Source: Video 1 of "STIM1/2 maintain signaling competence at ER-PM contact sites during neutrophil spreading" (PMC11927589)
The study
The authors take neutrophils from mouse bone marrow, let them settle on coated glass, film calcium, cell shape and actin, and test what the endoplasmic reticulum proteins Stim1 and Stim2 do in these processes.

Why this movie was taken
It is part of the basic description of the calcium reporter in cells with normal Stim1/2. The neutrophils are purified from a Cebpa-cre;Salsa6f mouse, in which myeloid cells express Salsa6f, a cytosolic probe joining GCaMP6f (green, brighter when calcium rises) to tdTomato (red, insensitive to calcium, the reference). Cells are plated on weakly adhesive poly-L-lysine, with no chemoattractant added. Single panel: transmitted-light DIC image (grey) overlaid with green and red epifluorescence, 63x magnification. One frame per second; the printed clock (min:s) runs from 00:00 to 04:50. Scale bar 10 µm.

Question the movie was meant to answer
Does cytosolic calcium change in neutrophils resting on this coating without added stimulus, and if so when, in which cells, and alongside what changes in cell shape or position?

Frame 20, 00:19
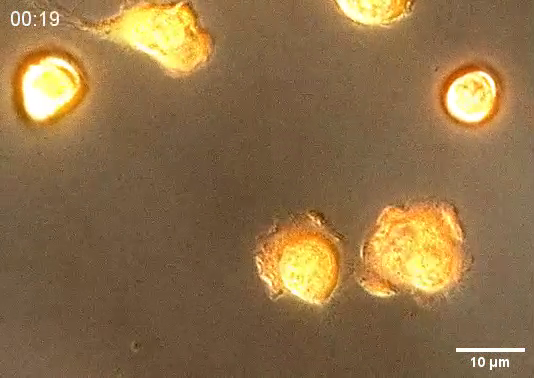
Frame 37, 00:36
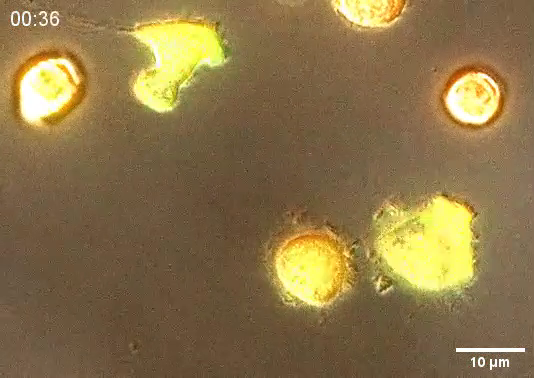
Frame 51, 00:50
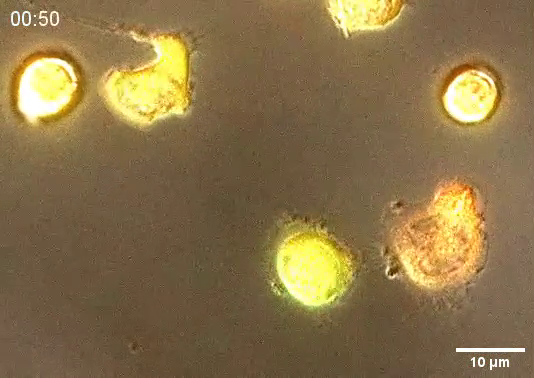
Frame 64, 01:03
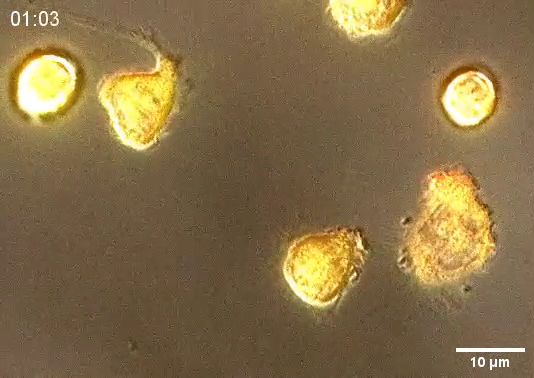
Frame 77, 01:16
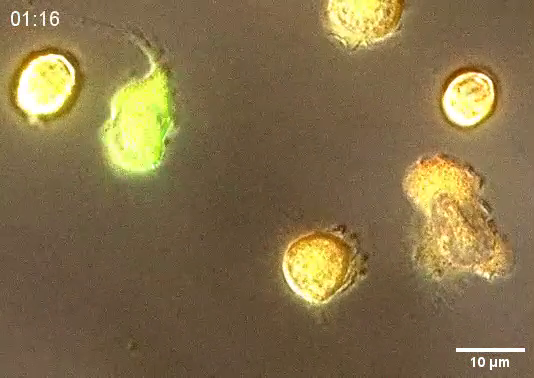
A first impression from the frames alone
Protruding tips look GCaMP6f-poor relative to tdTomato between floods, as if calcium were lowest at the front. Seen in frames: between floods, newly extending edges are more tdTomato-dominated than the cell body, in two cells and across several turns of the elongated cell, including the small corner at 03:35. During floods (01:39, 03:18) the new lobe is as GCaMP6f-rich as the body, so the difference is not a lack of sensor there. A front-low, rear-high calcium gradient has been described in other migrating cells (established knowledge). Here it would sit underneath the spikes and move with each new front (inference). An advancing edge imaged in GCaMP6f first and tdTomato second would gain a tdTomato-only rim, and thin regions near background are biased by display scaling.

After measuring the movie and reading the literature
Red cell fronts mostly come from misaligned colours
The reddish rims that suggested low calcium at the front of crawling neutrophils mostly come from a green image sitting about 0.3 µm below the red one, plus a probable delay of a fraction of a second between the two exposures, leaving room only for a small difference of a few percent (up to about 10% late in one cell).

What could not be tested comes first: the raw channels, simultaneous capture and a calcium-insensitive fusion are not available, so the cause of any small remainder is open.

A front-low calcium gradient in a crawling neutrophil would matter, because calcium at the rear is thought to release adhesions while the front extends. A reviewer of this paper asked about it, and the authors replied that it is difficult to image in unpolarized spreading cells.

The red tip is clear in one of the two named cells. The right cell's upward lobe is about 15% lower in green/red than the rest of the cell, also at matched red brightness. The elongated cell's tips differ by only 3% in two of its three named windows. Contrary to the first reading, the right cell's deficit stays in floods (-0.19).

The decisive control is a cell that does not protrude. In four of four cells, including the round static one, upper edges are redder than lower edges in 94-100% of frames, and the green image lies 0.2-0.3 µm below the red one. A lobe growing upward acquires a red cap by alignment alone.

A second effect depends on movement. In three of three motile cells the green image matches a shape 0.14-0.35 s older than the red one; the round cell shows almost no lag. Because a gradient could mimic a lag, I compared the same recently gained fronts at different moments. Fronts are redder than the body while brightening (-0.07 to -0.11) and slightly greener while fading (+0.02 to +0.08). Sequential exposure predicts this flip; a steady gradient does not. The exposure order itself is inferred, as Methods do not state it. Clipped red in thick bodies adds to the impression early on.

After both corrections the whole-movie difference is -0.03, -0.02 and 0.00. Results against a complete artefact explanation: registration alone leaves 6-14%; paused fronts remain 7% and 4% below paused rears in two of three cells; and the elongated cell keeps -0.10 after frame 217, where its vertical colour bias was also not fully removed. I give a real gradient about 10%.

Other movies do not rescue the claim. Video 3 is mixed; Video 5 shows redder advancing edges in six of seven cells, but a round cell there carries the same one-sided colour.

Front-low gradients are published in myoblasts with simultaneous channels, and false edge gradients in ratio images are well documented. The opened figures, Table S1 and review history plot no subcellular gradient. As released, this movie cannot establish one.

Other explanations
A. Real front-low resting calcium, about 10%. For: paused front minus paused rear -0.07 (elongated) and -0.04 (right), and the elongated cell's late residual of -0.10. Against: 0.00 in the middle cell; the right cell reverses late (paused front +0.05 versus body); front colour flips with momentary speed in 3 of 3 cells; the right cell's deficit persists in floods. The elongated cell's late residual coincides with an uncorrected top-bottom bias (-0.20 after the 2 px shift), so position-dependent misregistration near the frame edge is possible.
B. Green autofluorescence or organelle exclusion making lamellipodia redder, about 3%. For: would persist in floods. Against: static rim minus core is near 0 after the shift in most periods. Not directly testable here.
C. Background/display-offset bias of dim edges alone, about 2%. For: rims are dim on haze. Against: the right cell's red excess survives matching for red brightness (-0.14).

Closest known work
Nearest opened: PMC7593626 (passages): Fluo-4/Fura Red ratio rises from front to rear in migrating C2C12 myoblasts, channels acquired simultaneously. Same: claimed direction. Differs: cell type, dyes, capture.
PMC8418531 (passages): noise and background subtraction create false ratio gradients at thin cell edges. Same: edge-ratio artefact in motile cells. Differs: here the main causes are misregistration and probable exposure delay.
Abstract openings only: PMC8085234 (leading-edge calcium pulse in neutrophils moving to hydrogen peroxide, opposite polarity); PMC5747524 and PMC5747518 (Salsa6f in T cells); PMC11236710 (ER-plasma membrane contacts denser at the back).
Left as new: nothing biological. A check opened an unrelated paper through a wrong id.

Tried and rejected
Ratio maps without a saturation mask (interiors unusable). A global threshold that merged cells through haze, replaced by a local one. Thin-edge bias as sole cause. A correction script that returned no output, rerun on crops. Whole-field registration of Videos 3-5 gave no more than about 0.5 px offset in either axis at modest correlation (0.61-0.76), so the left-right bias in Video 5 is not shown to be a translation. Full artefact explanation at 100%: rejected, because paused fronts keep a few percent in 2 of 3 cells.

